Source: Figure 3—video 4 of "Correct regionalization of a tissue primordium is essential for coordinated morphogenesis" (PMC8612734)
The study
The authors film living Drosophila embryos while the salivary gland placode, a flat, roughly circular patch of epithelium, forms a tube. They segment and track the cells to measure apical area, cell rearrangement and myosin II, and compare wild-type embryos with mutants.

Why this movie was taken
It is the second extended movie of an embryo mutant for the transcription factor Huckebein (hkb−/−; sqhGFP42, UbiRFP; hkb[2]; ExpID0689), used for strain rate analysis. Left panel: cell membranes (Ubi-RFP-CAAX). Right panel: the same field, myosin II (sqhGFP). Both are shown in inverted grey, so darker means more signal. Images are surface projections of confocal z-stacks; the paper orients its panels anterior left, dorsal up. The placode is not outlined or labelled in the frames. The printed clock runs from -35:01 to 95:30, read as min:s; the zero of mutant movies was set by matching embryo stage from tracheal pits and segmental grooves. About 43 distinct frames, so roughly 3 min apart. Scale bar 20 µm.

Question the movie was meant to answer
How do cell shapes, cell arrangement and myosin II in the placode change over time in an embryo lacking Huckebein?

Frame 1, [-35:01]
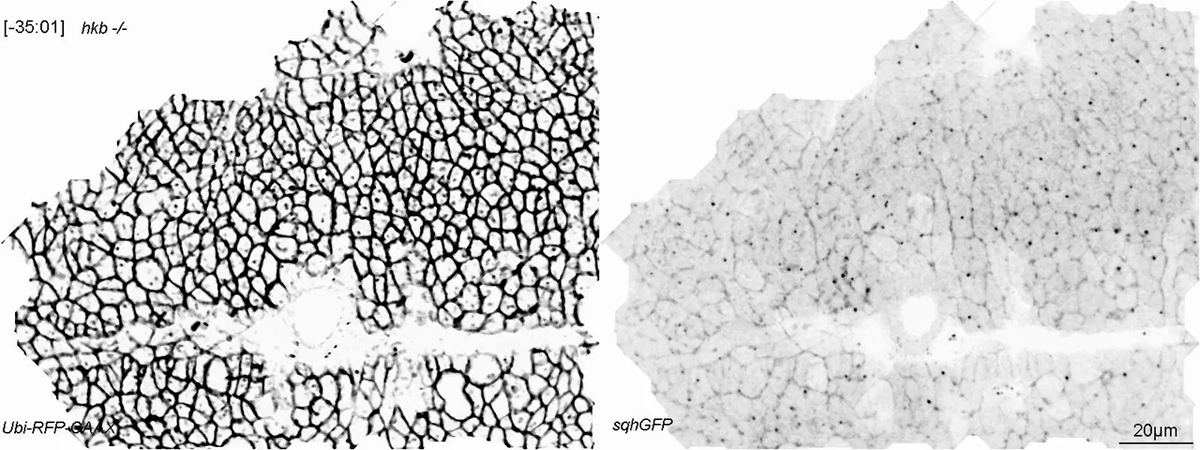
The salivary gland placode is a patch of roughly 100 cells on each side of the embryo's ventral midline, and here it is still part of a flat epithelial sheet. Normally, apicomedial actomyosin constricts cells at its dorsal-posterior corner first. Their apices shrink, the cells become wedge-shaped and a pit forms off-centre. Cells farther out elongate toward the pit and exchange neighbours, feeding the tube in an orderly sequence. Huckebein is expressed early near the future pit, and earlier work found that its loss displaces invagination toward the placode centre. The experiment asks which behaviours depend on it: constriction, intercalation or the placement of myosin (Sqh, the regulatory light chain).

At this stage the tissue looks to be before invagination. The membrane marker shows a continuous mosaic of polygonal apices with no pit and no distinct cluster of constricted cells, so the placode cannot be told from its surroundings by shape. A few large, rounded cells are probably in mitosis. Myosin is weak at junctions and otherwise sits in scattered puncta, denser in a small group near the midline; a few longer dorsoventral lines may mark compartment boundaries or forming grooves. The pale horizontal strip is probably the ventral midline, poorly captured by the surface projection.

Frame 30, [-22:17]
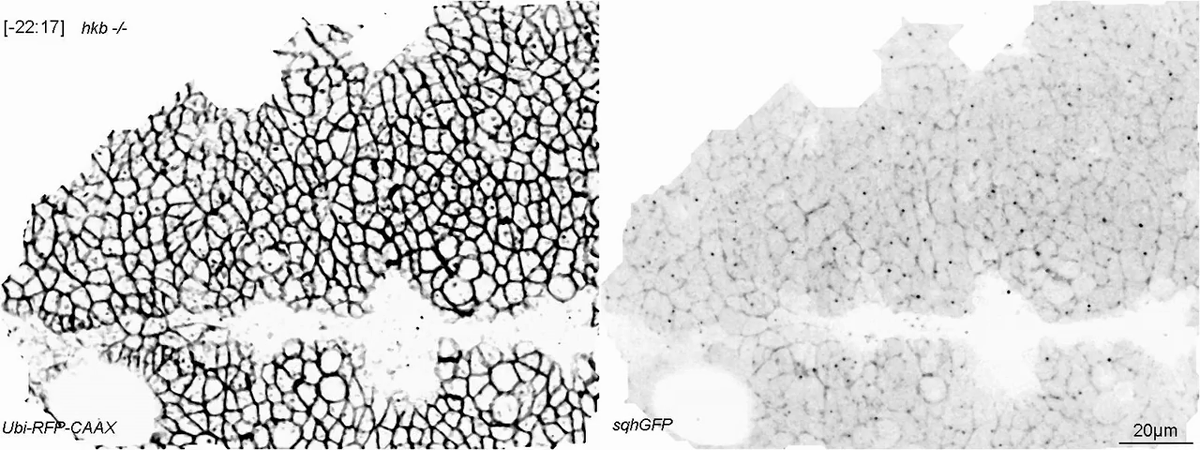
The epithelium is still flat and dividing, but a first local sign of contractility appears. By the end of the interval, several cells a few rows from the midline, in the anterior half of the field, have stretched into wedges that meet at a shared point. Myosin marks short, branched junctions at the same spot. Junctional myosin there is probably shortening cell contacts and drawing the cells into a rosette-like group. This could be early placode activity or an ordinary neighbour exchange; one frame cannot tell, and no pit or field of shrunken apices is visible.

Large round cells come and go within one or two frames, mostly beside the midline, and two take dumbbell shapes, one next to the midline and one several rows dorsal to it, which supports the earlier reading of mitosis. Wild-type salivary gland cells stop dividing once specified, but in other hkb mutant embryos gland cells divide abnormally (PMC10869137). Roundness alone therefore cannot tell epidermis from placode here. The myosin cluster near the midline noted earlier faded within about 3 min, so it was not a stable placode-wide pattern. Elsewhere myosin remains weak and punctate.

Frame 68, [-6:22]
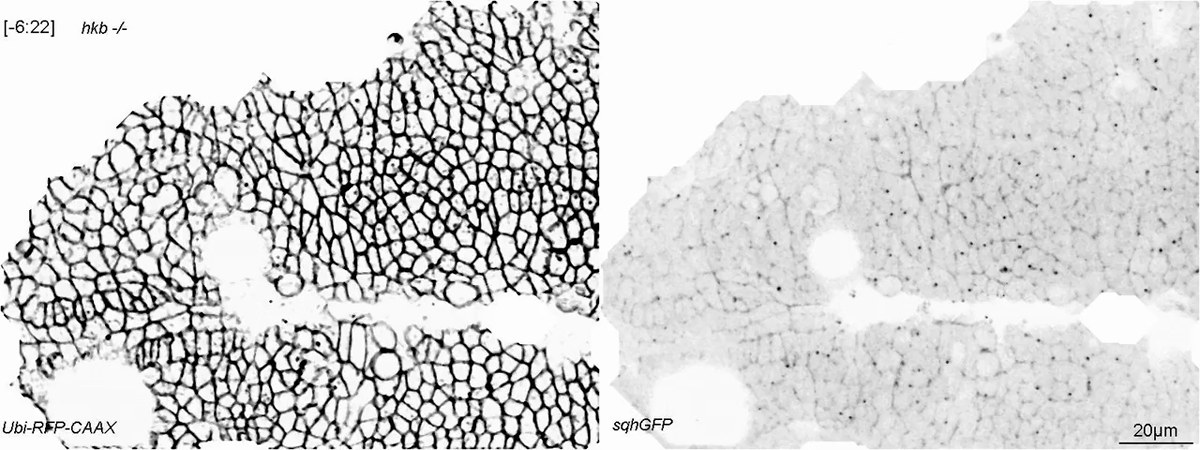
The epithelium is still flat, with no pit and no lasting cluster of shrunken apices just before the stage-matched zero. The earlier rosette has loosened: its wedge-shaped cells still converge for the first few minutes, but by about -9:33 broader polygons occupy that region and the branched myosin has faded. This favours a passing neighbour exchange over the start of invagination. The round gap now nearby is not a pit, because intact cells filled that place one frame earlier; the surface projection probably missed them.

Myosin instead appears in thin dorsoventral lines along aligned junctions, clearest from -9:33, beside cells elongated in the same direction. These may be supracellular cables at a compartment boundary or forming groove, though they are faint and their positions vary. Farther posterior, compact polygonal cells carry a weak junctional network and puncta, without obvious strong apicomedial myosin. Rounded, probably mitotic cells continue to turn over, mainly near the midline and anteriorly.

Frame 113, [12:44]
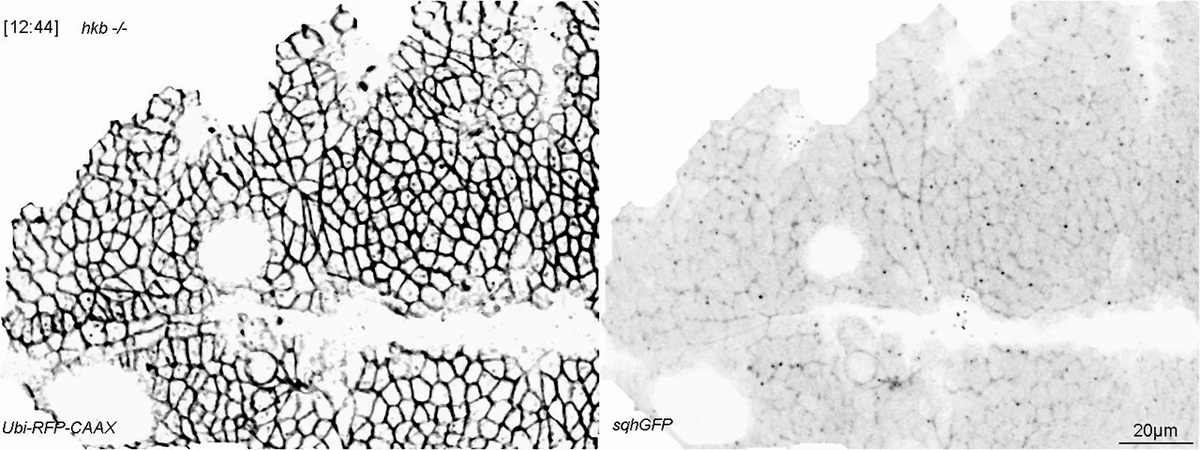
A boundary is sharpening in the epithelium, but invagination has not begun. Myosin's scattered dorsoventral lines resolve after about 6 min into longer, bent tracks running toward the midline, and narrow cells aligned alongside them separate loosely packed anterior epidermis from compact posterior polygons. Tension along linked junctions probably straightens this interface. The compact patch could be the placode and the tracks part of its anterior cable. A compartment boundary need not be a rival reading: in wild type the anterior side of the placode cable is a retained parasegment-boundary cable (PMC3562440).

Inside the patch, apices stay broadly similar in size, and myosin remains weak at junctions and in puncta, with no sustained apicomedial build-up. In wild type, constriction would begin near the dorsal-posterior corner; no such focus is evident here yet. By 12:44 wedge-shaped cells form a rosette beside the boundary, consistent with local neighbour exchange, though its outcome is unknown.

The nearby round gap closes, showing intact cells, then reappears, supporting a projection gap rather than a pit.

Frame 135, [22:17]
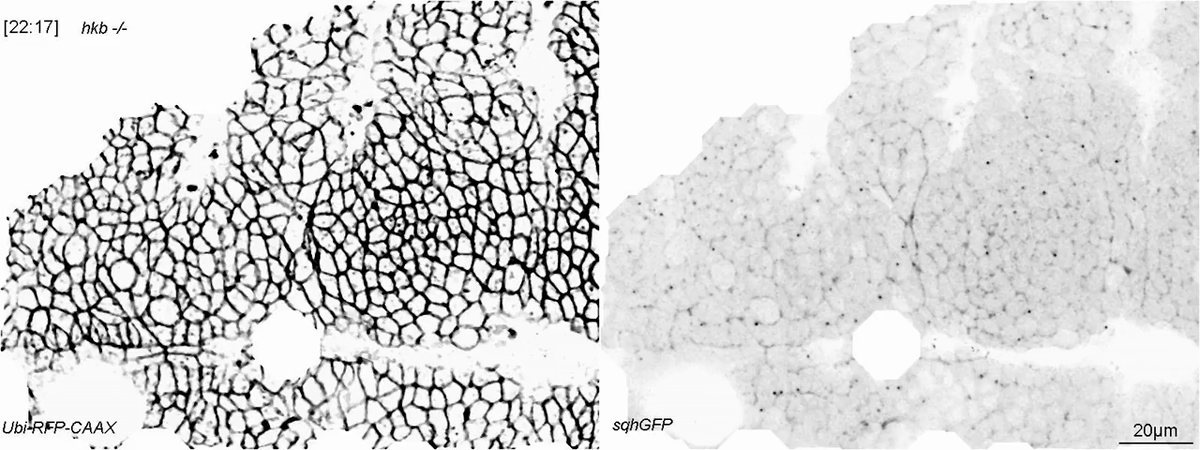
The placode now stands out as a tissue of its own: the compact posterior patch has become a rounded field of small apices, ringed by larger, looser epidermal cells anteriorly and dorsally. By 22:17 its smallest apices lie near the middle rather than clearly at the dorsal-posterior corner, a first hint of central constriction. That would fit the displaced invagination known from earlier hkb work, but the difference is modest and no pit has opened.

Myosin forms a fine network with puncta across the patch, slightly denser than in the surrounding epidermis, though no strong apicomedial focus is evident. Its clearest structure is the anterior track, which gathers into a Y-shaped line by 22:17. There the rosette's wedge-shaped cells have given way to slender, tightly packed cells along one dense seam, so linked junctions are probably contracting and aligning the interface. A fainter, broken line now runs along the posterior side, so the patch lies between two dorsoventral lines about 54 µm apart. These are probably the two parasegment boundaries that flank the placode.

Round, probably mitotic cells persist mainly in the anterior epidermis, but by 19:06 one also rounds up at the patch's posterior edge, too close to the line to assign to either tissue.

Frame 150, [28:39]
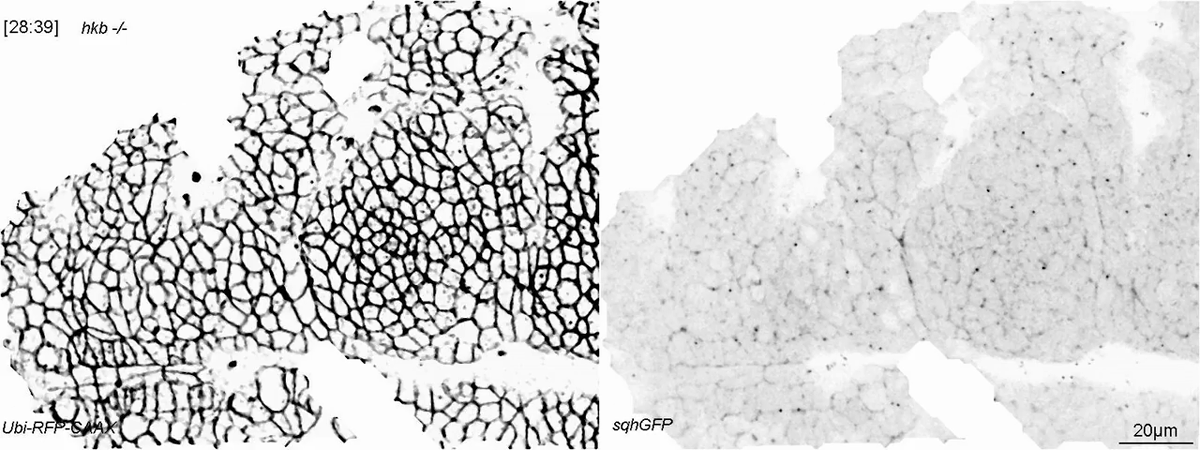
Constriction is now taking hold inside the placode, and it is central rather than dorsal-posterior. The hint seen at 22:17 persists through 25:28 and sharpens by 28:39 into a tight cluster of very small apices near the middle of the patch, perhaps slightly toward its anterior side, with larger cells all around. The dorsal-posterior cells, which would lead in wild type, stay comparatively broad. This fits the idea that Huckebein helps place the first constriction, not that it is needed for cells to constrict at all. No open pit is visible.

Myosin in the cluster is only a fine network with puncta, so weak or pulsed contractility, poorly sampled at 3 min intervals, may be driving the shrinkage. At the anterior edge, the Y's upper arms fade while its stem remains a straight line. A fainter myosin line also follows the dorsal-posterior edge, suggesting a partial cable around the placode.

Two large round cells in the anterior epidermis are replaced by smaller ones, consistent with completed divisions.

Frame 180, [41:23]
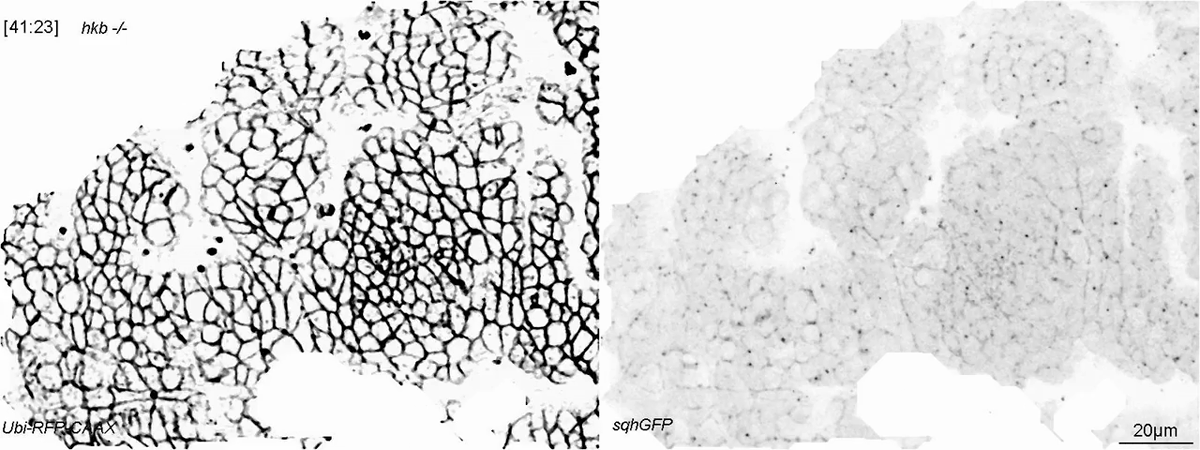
The central constriction deepens steadily. Apices in the middle of the placode shrink from a median near 16 µm² at 28:39 to about 13 µm² at 41:23. The tightest cluster looks looser at about 35 min and compact again by 41:23, but the middle as a whole does not re-expand, so this is probably a change in which few cells are smallest, or in projection depth, rather than a relaxation of the tissue. Dorsal and dorsal-posterior cells stay larger, so the wild-type starting corner is still not leading. The crowded, blurred membranes could mark a shallow dip, but no pit is resolved.

Myosin in the cluster is a slightly denser mesh of puncta, still without a strong apicomedial focus. At the border the balance shifts: the anterior line weakens by 35 min to fainter segments nearer the midline, while the posterior line becomes the clearest one at 35 to 38 min. The placode's edge therefore stays under probable tension, though unevenly.

Around the placode, epidermal lobes become separated by clefts, probably deepening segmental grooves. Anteriorly, many cells round up by 35 min and smaller cells fill the region by 41:23, consistent with a burst of divisions. One large round cell also lies just inside the placode's anterior line at 38:12 to 41:23, possibly a gland cell entering mitosis, as reported in other hkb mutants (PMC10869137).

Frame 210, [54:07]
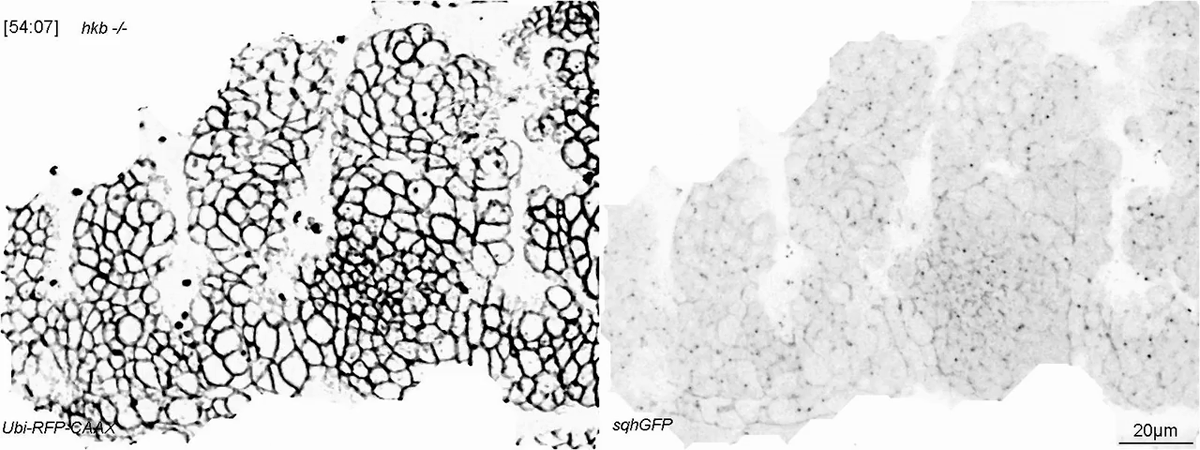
Constriction is spreading from a small central cluster into a broad field. The tight group persists through 44:34, and at 47:45 a few narrow wedge-shaped cells converge within it. By 50:56 to 54:07, small apices extend anteriorly and posteriorly across the mid-placode, without one clearly dominant point. The cells are evidently able to constrict without Huckebein, but the shrinkage does not look focused on the usual corner. The wedges could reflect local rosette formation, although none can be followed to a completed neighbour exchange, and no open pit is resolved.

Myosin now supports active contraction: its mesh and puncta become denser across this field from 47:45, probably including apicomedial pools as well as junctions. At the same time the posterior border straightens into one continuous myosin line along most of the placode's side, with thinner lines anteriorly and oblique strands at the dorsal-posterior edge by 50:56.

Large cells round up at the dorsal edge of the field by 54:07, probably for mitosis. Their place at the border leaves their tissue uncertain, and because gland cells can divide abnormally in hkb mutants (PMC10869137), rounding does not prove that they are epidermis. Posteriorly, the groove widens between epidermal lobes.

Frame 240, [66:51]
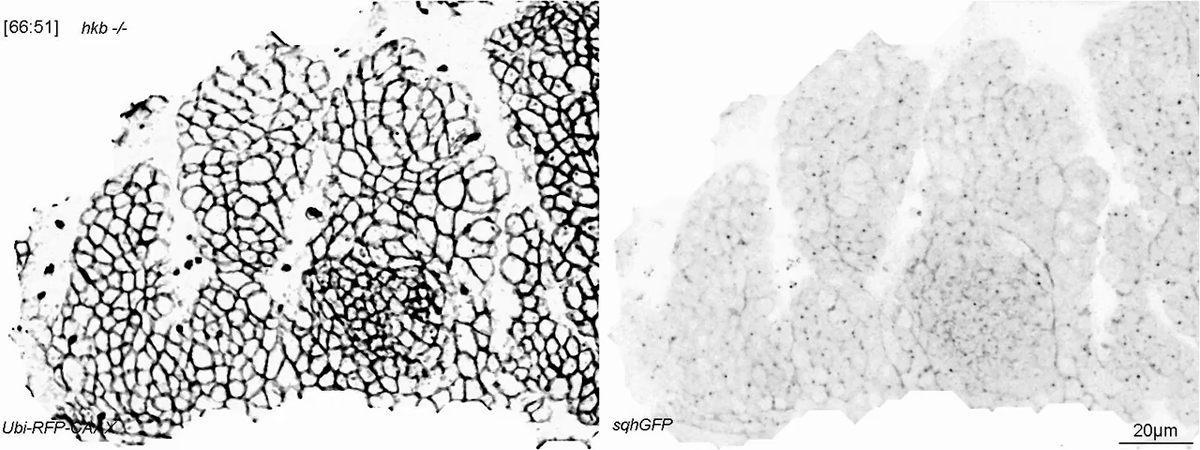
The placode is now rounding up inside a contractile border while constriction spreads across most of its surface. Myosin strands cross its dorsal edge by 57:18, and by 63:40 they form one curved line around the dorsal-posterior edge. By 66:51 this arc joins the posterior line, with fainter lines along the anterior edge, leaving the side toward the midline least defined. The order matches wild type, where a new dorsal section links older cables at the two flanking boundaries (PMC3562440). Cells along the dorsal rim lie flattened parallel to it, as expected if linked junctions are under tension.

Inside, small apices and a dense mesh of myosin puncta, probably both junctional and apicomedial, fill the field. Besides the middle, a second tight cluster of tiny apices forms at the dorsal-posterior corner by 63:40 to 66:51. The corner that leads in wild type is thus constricting late here, well after the centre. Cable and constriction machinery both form without Huckebein, yet no open pit is resolved. Blurred, crowded membranes near the posterior rim could mean cells are tilting as the sheet bends, or just projection depth.

The large round cells at the dorsal border give way to smaller polygons by about 60 min, consistent with completed divisions.

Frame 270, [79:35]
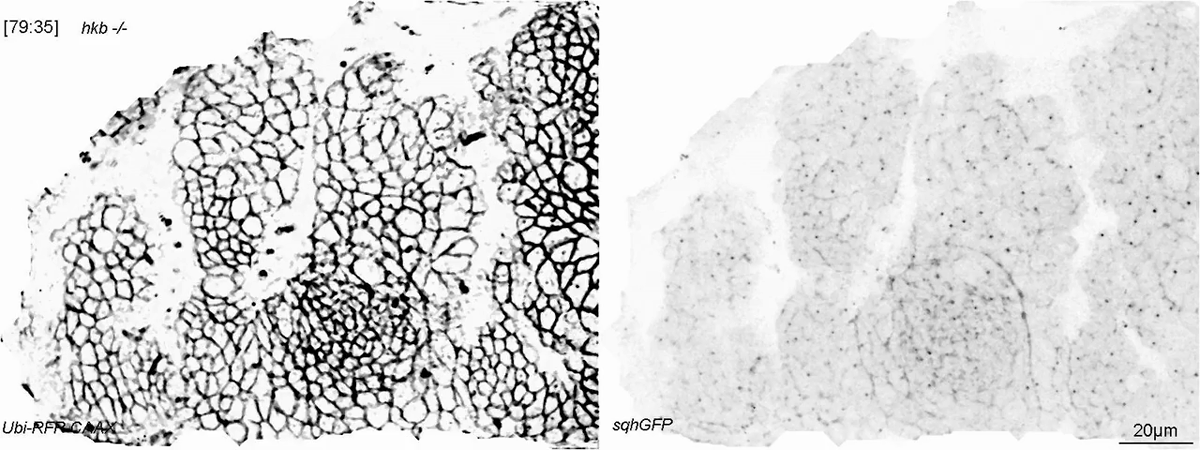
The placode is strengthening its contractile border, and a cell divides inside that border. Myosin along the posterior edge, a steady line throughout, joins the dorsal arc into a smooth curve. The anterior side briefly shows a long curved line at 76:24, then shorter, broken pieces at 79:35. Inner strands parallel to the rim appear from about 70 min. Cells just inside the rim are drawn out parallel to it, so tension probably runs around the circumference as well as within single apices.

At 79:35 one large, round cell with pale myosin lies between the dorsal arc and the inner strand, where apices had been small; it is probably in mitosis. Salivary cells do not divide in wild type but do in hkb mutants (PMC10869137), so this may be that defect.

Small apices and a dense myosin mesh persist through the middle and dorsal placode, while cells toward the midline stay broader, so constriction is graded. A blurred patch in the posterior-dorsal placode around 70 to 73 min is later occupied by small outlines, suggesting a shallow dip or changing projection depth rather than a lasting opening.

Between cable and posterior groove, epidermal cells narrow and fade, probably tilting into the groove.

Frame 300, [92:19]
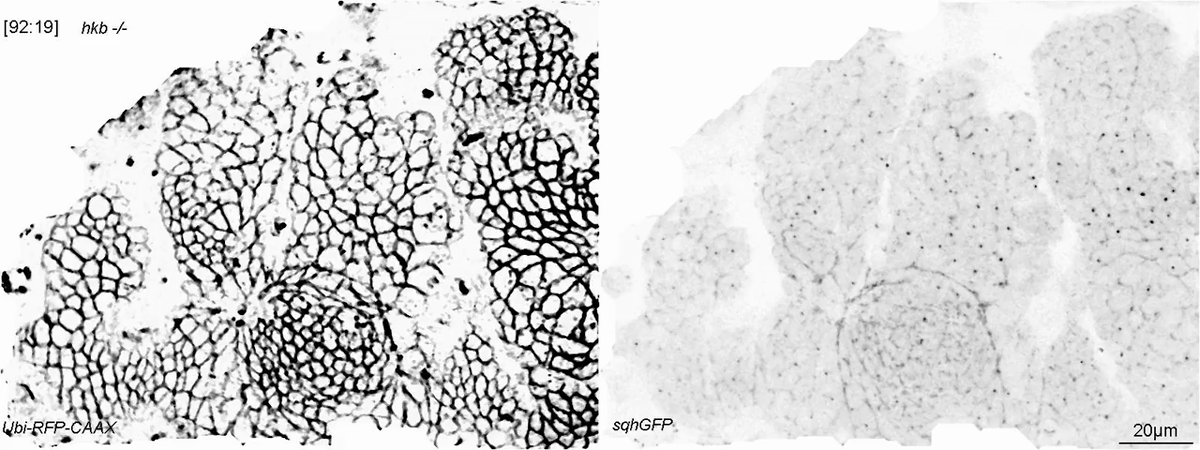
The placode's contractile border is closing into a nearly complete ring. The anterior side, only broken lines at 79:35, becomes a continuous curve from about 86 min and joins the dorsal and posterior myosin arcs, leaving only the midline side undefined. The ring is also tightening: the placode spans about 42 µm from anterior to posterior, against 46 µm at 79:35. Just inside the rim, cells lie thin and concentric, consistent with circumferential tension or with the sides of a broad, sinking bowl seen at a slant. At the dorsal-anterior corner, epidermal cells outside the ring narrow toward one spot from about 86 min, where the ring meets the groove; pulling from either could produce this fan.

The round cell inside the dorsal arc is replaced at 82:46 by smaller rounded cells with a short myosin bar between them, most simply a division within the placode border. Another dumbbell-shaped cell, outside the dorsal-posterior rim at 86 to 89 min, is probably dividing epidermis.

Inside, apical area has levelled off at about 10 to 11 µm², and the myosin mesh becomes finer, so medial contractility may be easing as the cable firms up. No narrow pit is resolved. From 89:08 dense granules of membrane marker collect in the dorsal-posterior part, possibly fragments of a dying cell.

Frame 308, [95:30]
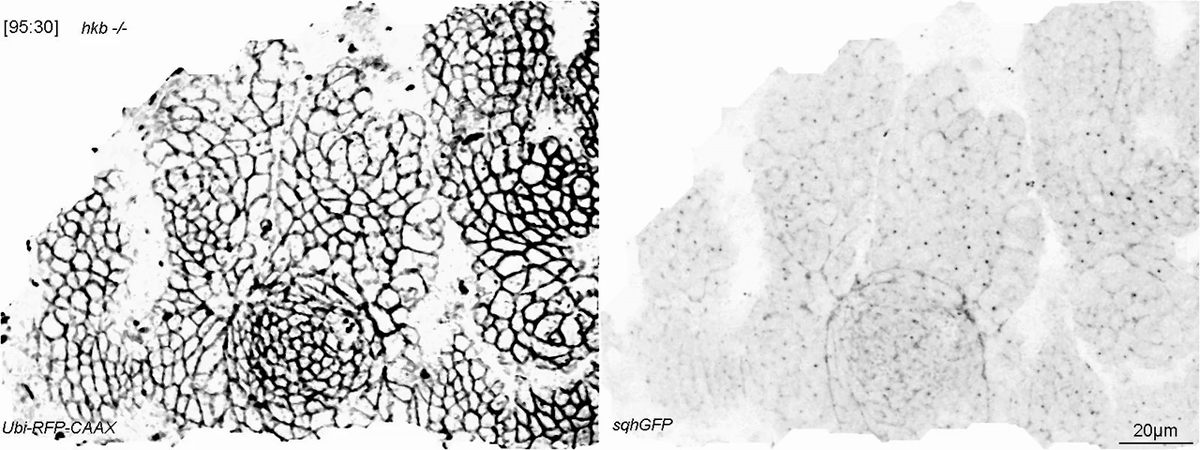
The placode ends the movie as a constricted disc inside a persistent contractile border, without a narrow central pit. Myosin stays continuous along the anterior and posterior edges and can still be traced over the dorsal side. It now gathers most strongly at the dorsal-posterior corner of the rim, in a dense patch beside thick, stretched membranes, perhaps where the cable pulls hardest on its neighbours. Just inside the rim, several concentric myosin strands follow rows of thin, curved cells. Tension may be shared across these rows, or they may be the steep sides of a broad, shallow depression whose floor is the disc. The midline side remains undefined, so the ring has not closed.

Small polygonal apices still fill the middle, over a fine myosin mesh without a dominant focus. Next to the bright rim corner, cell outlines are lost over a few micrometres, myosin is pale, and the granules present since about 89 min remain. This could be a local dip or a dying cell; gland cells are known to die in hkb mutants (PMC10869137).

In this embryo, cells lacking Huckebein constrict and assemble much of a cable, but their shrinkage starts centrally and spreads broadly. Huckebein probably helps position and coordinate these forces rather than enabling them.

